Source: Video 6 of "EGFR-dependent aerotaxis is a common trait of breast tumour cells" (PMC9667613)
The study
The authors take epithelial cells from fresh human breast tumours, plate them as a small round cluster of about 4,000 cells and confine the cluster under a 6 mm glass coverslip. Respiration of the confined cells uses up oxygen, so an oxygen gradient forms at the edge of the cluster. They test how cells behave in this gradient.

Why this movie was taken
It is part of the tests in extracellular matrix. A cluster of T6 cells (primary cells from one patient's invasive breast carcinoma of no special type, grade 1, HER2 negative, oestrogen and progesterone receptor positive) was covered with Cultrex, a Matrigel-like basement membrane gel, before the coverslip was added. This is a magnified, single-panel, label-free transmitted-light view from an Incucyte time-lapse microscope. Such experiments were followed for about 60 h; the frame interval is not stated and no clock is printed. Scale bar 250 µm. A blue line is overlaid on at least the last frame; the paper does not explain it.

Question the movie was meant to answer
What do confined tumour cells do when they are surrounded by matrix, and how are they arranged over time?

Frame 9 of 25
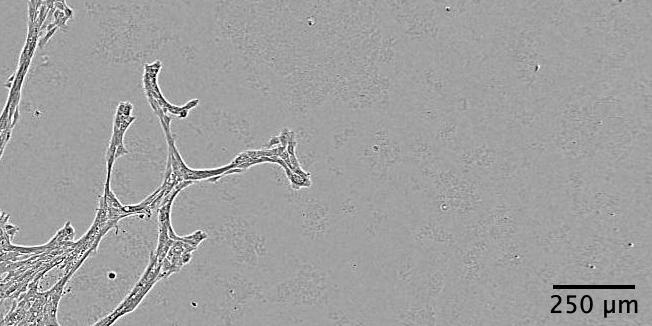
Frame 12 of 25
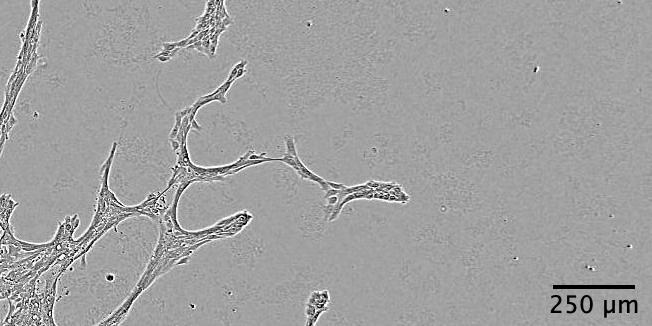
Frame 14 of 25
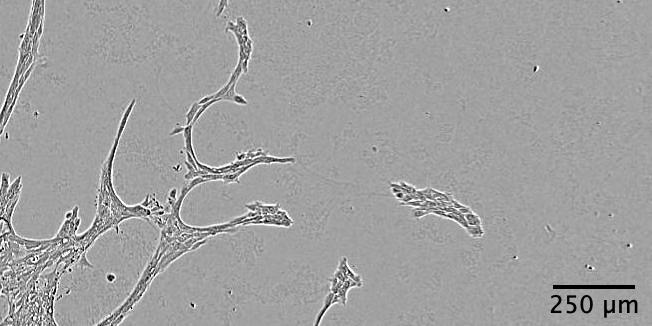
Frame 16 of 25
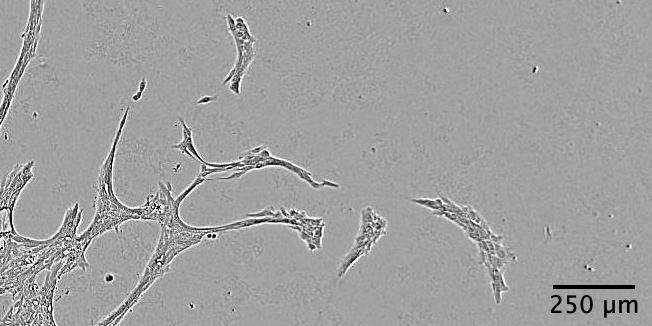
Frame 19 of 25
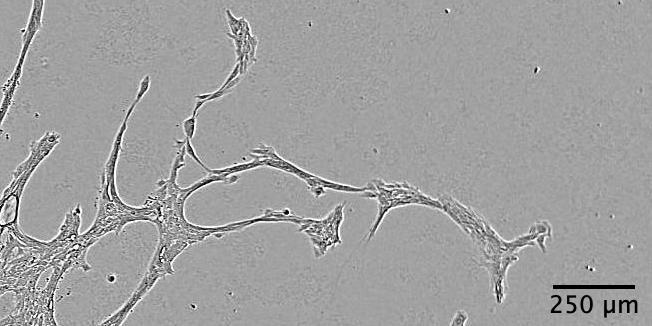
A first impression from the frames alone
One group captures the head of another and the parent stalk then breaks. Twice, a branch's broad head contacts a neighbouring group and separates from its own stalk soon after. The side projection's head joins the upper front between frames 9 and 10, when its stalk parts. The lower branch's head touches the joint around frames 21-22, most of its cells move across, and the bridge parts by frame 24. Rupture may therefore be a transfer of cells between groups, with the new contact winning over the old one, rather than only a stalk failing under its own front's pull. In the second case some cells stayed with the branch, as in a contest. The first case cannot be ordered because fusion and rupture fall within one interval.

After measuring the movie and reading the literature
Invading tumour strands swap heads, then connections break
When the broad tip of one invading strand of breast tumour cells touches a neighbour, its cells sometimes join the neighbour and the link to their own strand breaks within a few hours (5 of 12 contacts noted), but strands also break with no neighbour and many contacts last, so the touch is not shown to cause the break.

Whether touching a neighbour makes an invading strand break cannot be settled here. It needs blinded rupture counts for touched and isolated heads of equal stalk width, imaged every few minutes. The weak version I could run does not establish it.

What is seen is simpler. T6 cells leave the cluster as branching strands with broad heads on narrow stalks. In 5 of 12 head contacts I annotated in two movies, the head joined its neighbour and its old link parted within about three frames; contact clearly came first in 4 of 11. Two were later or mixed, three lost the contact and two stayed joined.

In the main movie the side and upper heads join between frames 9 and 10, when the side stalk parts, so order is unreadable. That stalk had already narrowed from 43-49 to 30 µm in a padded mask. The group then left its other stalk with no new neighbour.

The lower branch touches the joint at 20-21 and stays linked while its head empties, its mask area falling 63% by 24. At about 2 h per frame (inferred), parting came 4-8 h after contact. Its stalk survived; the neck within the head parted. So neither case alone shows contact first and then a broken parent stalk.

Video 5 adds three ordered cases in nine annotated contacts: a head joins a free group, two stalked heads fuse and leave both stalks, and an arm captures a hooked head. In a further event the stalk failed before fusion. Video 5 may be the same well.

Isolated heads also break: 3 of 59 hand-counted intervals in the main movie, 14.5% per three frames. Five of 12 exceeds that (p=0.021), but 4 of 11 ordered does not clearly (p=0.062), nor 2 of 10 for own-stalk breaks (p=0.44). My contact list is incomplete: an automated list has 36 loop closures in Video 5, some spurious, and on that denominator, 3 of 36, there is no excess.

I therefore favour moving fronts that thin their strands, with a touched neighbour taking over cells whose old link empties or fails. Tension, adhesion and pulling are untested.

Fig 6 and the captions describe cohorts behind leader cells, not exchange. The nearest paper opened, PMC4366230, shows breast tumour aggregates joining by contracting cables; strand rupture is also known. What remains new is the sequence in heads still anchored by stalks.

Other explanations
1. Contact causes rupture, the neighbour pulling harder than the old stalk (about 15%). For: ordered cases 2, B, C, D; cells string across. Against: 3 of 59 isolated intervals also ruptured; 5 of 12 contacts did not cost the link; case 1's stalk thinned before contact; enrichment disappears with the stricter counts (4 of 11, p=0.062; 2 of 10, p=0.44) and the larger loop list.
2. Coincidence: advancing heads both meet neighbours and break in the same late hours (about 10%, and not excluded statistically). For: case A, where the small stalk was a broken thread by frame 20, before fusion at 22; weak test. Against: four ordered sequences with visible emptying or parting after joining.
3. Emptying rather than tearing (part of the best explanation; best fits case 2, whose stalk survived). For: area falls over four frames. Against: thin threads left behind suggest some stretching.
4. Sampling or overlap artefact (about 5%). For: case 1 cannot be ordered; depth is unresolved. Against: joined masses move together in case 1, C and D.

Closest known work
Nearest: PMC4366230 (opened, passages): breast tumour aggregates in Matrigel join through probe/facilitator cells and a multicellular cable that contracts and pulls the smaller to the larger. Same: contact, bridge, cells joining across it, breast tumour cells in basement-membrane gel. Differs: free aggregates over hundreds of hours. Left as new: heads still anchored by stalks join a neighbour and their old link then parts (5 of 12 annotated contacts; 4 of 11 ordered).
PMC5338862 (opened, passages): same in melanoma; cells from the large aggregate enter the junction and the cable contracts.
PMC10483614 (opened, passages): outgrowths let distant clusters meet and coalesce in Matrigel. Differs: no severing of a parent strand in the passages read.
PMC12410839 (opened, passages): single cells and groups rupture from invading strands in channels; strong chemotaxis gives larger, faster ruptures. Same as the isolated ruptures here. Differs: reattachment not considered.
PMC9184589 (opened, passages): collective detachment of luminal breast cancer clusters via CD44 and macrophages. Differs: no contact-linked rupture in passages read.
PMC6208388 (search result only): original confinement aerotaxis assay.

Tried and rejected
Drift, splicing and overlay artefact: checked and rejected. Locating Video 6 in Video 5 by template matching: best score 0.49, no consistent position, so same-well origin is open. Automated tip counts (18-92 per frame) overcount small protrusions; the 21 automated splits include bridge losses and probable segmentation errors, with about 4 following recent head contact; 36 loop closures include body holes. Hand-counted base rate and binomial test run at the end: weak and post hoc; does not survive stricter event definitions. Video 5 isolated heads at risk could not be counted reliably even on full-size frames. Case 2 stalk and bridge widths rejected (padded mask; path crossed a gap); only areas used. Frames 13-14, second upper branch near the departing group: a gap is visible at 13, so not counted as capture.

